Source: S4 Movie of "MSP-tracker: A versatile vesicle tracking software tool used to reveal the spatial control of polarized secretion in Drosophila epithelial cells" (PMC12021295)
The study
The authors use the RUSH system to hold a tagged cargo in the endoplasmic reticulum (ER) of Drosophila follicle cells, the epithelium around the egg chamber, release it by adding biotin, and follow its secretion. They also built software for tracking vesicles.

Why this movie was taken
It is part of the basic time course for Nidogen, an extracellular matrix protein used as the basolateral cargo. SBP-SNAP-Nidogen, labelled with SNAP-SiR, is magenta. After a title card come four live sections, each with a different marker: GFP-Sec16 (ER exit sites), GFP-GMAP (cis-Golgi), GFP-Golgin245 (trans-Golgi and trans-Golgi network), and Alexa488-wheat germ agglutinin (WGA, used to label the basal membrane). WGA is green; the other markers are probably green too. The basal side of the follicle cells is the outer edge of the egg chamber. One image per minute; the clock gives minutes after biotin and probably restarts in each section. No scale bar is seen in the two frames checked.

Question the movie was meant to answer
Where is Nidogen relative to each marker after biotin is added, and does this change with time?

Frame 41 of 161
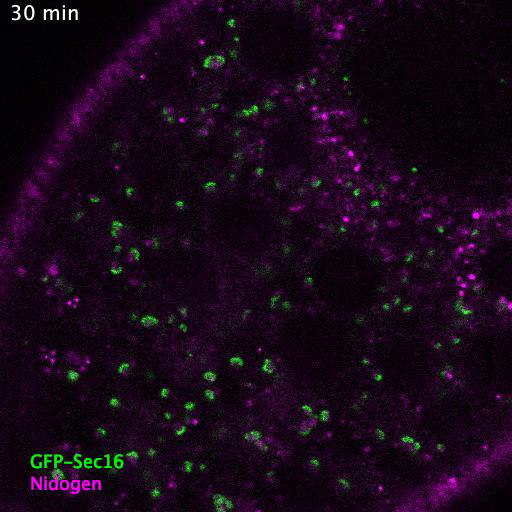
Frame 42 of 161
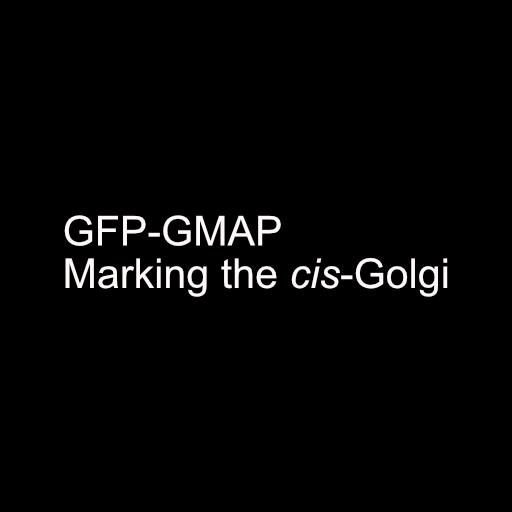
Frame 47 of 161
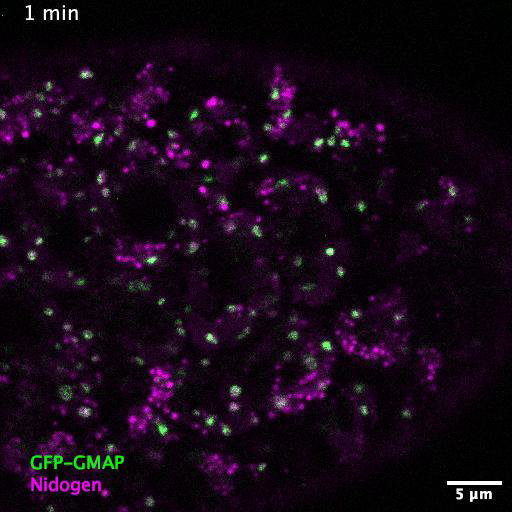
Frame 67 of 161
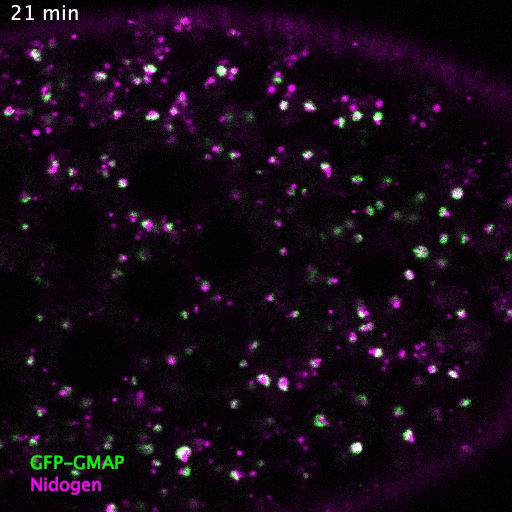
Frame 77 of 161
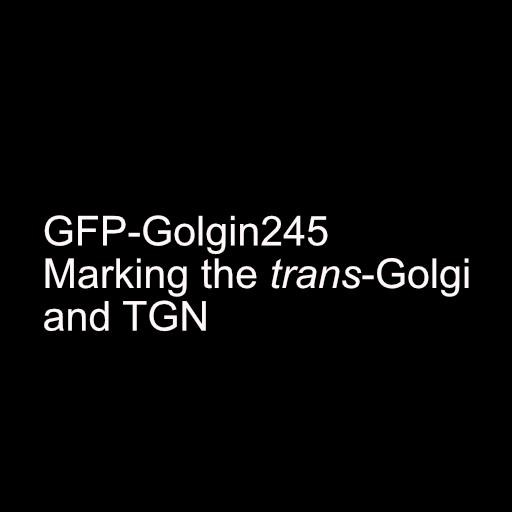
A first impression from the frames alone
A beaded Nidogen patch seems to be replaced in place by a row of cis-Golgi units, so cargo release may build or recruit Golgi membrane locally. Seen: at 1-9 min this site is a bead cluster with diffuse Nidogen between the beads and only one or two GMAP spots. At 14-21 min several GMAP-positive, Nidogen-loaded units lie there, and at 28 min a short row of GMAP units holds little cargo. Known: fly Golgi stacks lie beside ER exit sites, and Golgi size can depend on cargo flux. Inference: the cargo wave may recruit GMAP to pre-Golgi clusters or make a small Golgi enlarge or split, rather than only filling fixed stacks. Drift or a focus change bringing existing stacks into view is a serious alternative, because the marker itself appears.

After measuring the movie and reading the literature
The Golgi row probably appears because focus shifts
At one place in one movie a cluster of cargo beads seems to turn into a row of Golgi units, but neighbouring nuclei grow into view at about the same minutes, and most other bead clusters gain no Golgi units, so a shift of the imaged plane is the likeliest cause.

The question is whether Nidogen leaving the ER builds new cis-Golgi where a beaded cargo patch had been. First the limits: each movie is a single plane, without a z-stack or a no-biotin control, so neither new building nor earlier presence out of plane can be shown directly.

At the reported site the sequence is real. A beaded patch with one bright GMAP spot at 4-9 min holds several loaded units by 13-14 min and a row with less cargo later. The local GMAP count rises from 2.6 to 5.0 while the field interior falls from 83 to 70. But at 1-3 min more GMAP units lay just below; they vanished within one minute and units stood there again at 13-14 min. Organelles that leave and return suggest a moving section.

The nuclei support this. Between 9 and 12 min, as the row appears, two of four nuclei around the site grow strongly in the image (113 to 2104 and 969 to 2599 pixels); a third had grown mostly before, and the fourth barely changes. The imaged layer therefore changes locally. It is not a clean shift of the whole field: the chamber outline moves out over the section but is flat at that moment, other dark areas behave variously, and no field-wide exchange of spots occurs in that step. Tissue movement or rotation may contribute.

If bead patches turned into Golgi, other patches should do so. Of seven clusters chosen by rule, two gain GMAP units, including the reported one, and the other gains only half a unit; the mean change is zero. Early Nidogen seems to predict later GMAP, but the same map predicts backwards in time more strongly. In the Cadherin99c movie, six-minute means of clear GMAP spots are 65, 66, 74, 66 and 66 above the middle threshold; bright spots fall from 47 to 37, and weak ones rise from 79 to 147 for an untested reason.

Some evidence goes the other way. One new unit brightens steadily over five frames without earlier haze, and bright GMAP spots pass through a transient rise. Growth could do this; so could entry into focus.

The rest is ordinary: Nidogen fills GMAP-positive Golgi near 12 min and leaves, as plotted in Figs 2H and 7B and shown in S2E Fig. The authors acknowledge movement and rotation in these 2D time courses. Cargo loss lowers Golgi number over hours in trypanosomes, so the idea is reasonable, but this site is weak evidence for it. I judge a plane or tissue shift about 85% likely.

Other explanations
1. The cargo wave recruits GMAP, builds, enlarges or splits Golgi locally: about 5%. For: local count 2.6 to 5.0; the gradual climb of one unit; median of the 100 brightest GMAP spots rises 80 to about 105-115, then back to 80; early Nidogen predicts later GMAP given early GMAP (partial rho 0.40, shifted-map null max 0.20). Against: the same map run backwards in time gives 0.60, and with nuclei excluded 0.20 forwards (null max 0.26) against 0.54 backwards, so the correlation has no direction; 2 of 7 sites; falling interior count.
2. Sideways movement of existing Golgi into the patch: about 9%. Not separable at 1 frame/min; does not explain the growing nuclei alone.
3. Bleed-through of Nidogen into green: about 1%. Bright early beads carry no green and late units are green with little magenta. In S3 Movie, bleed-through or more tissue in view could explain the rise of weak spots; not tested.
4. Bleaching or display scaling: cannot create local spots.

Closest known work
Nearest opened: PMC6001540. Blocking the main cargo (VSG) in trypanosomes cuts Golgi number from 3.5 to 2.0 per post-mitotic cell over 8 h. Same: cargo flux affects Golgi number. Differs: organism, loss rather than a pulse of cargo, hours not minutes, per-cell counts.
PMC12021295 (source, opened): same experiment; cargo timing through GMAP, not Golgi growth.
Abstracts only: PMC4980449 (cargo load, Sec16 splicing, exit sites in T cells); PMC3044168 (paired fly Golgi stacks at exit sites); PMC7322076 (beaded rings of exit sites around plant Golgi).
Left as new: nothing established. Minute-scale cargo-driven Golgi assembly in follicle cells was not found in 7 searches, but this movie does not show it.

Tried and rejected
A script failed on import and one returned no output (rerun as 37). The whole-field bright-spot count rises from 76 to about 105 by 9 min, but the interior count at a lower threshold does not; more tissue in view is the likely reason. Counting dark nuclei by one fixed rule was dropped: it failed as magenta dimmed. A survey of dark minima was mixed: some grow, others such as (164, 381) and (290, 365) do not, so a uniform z-shift over the field is not shown. I looked for early out-of-focus haze at the new unit and found none. The partial correlation looked positive but failed time reversal. An earlier draft said three nuclei grew in the same minutes and that S3 counts were simply flat; both are narrowed here.

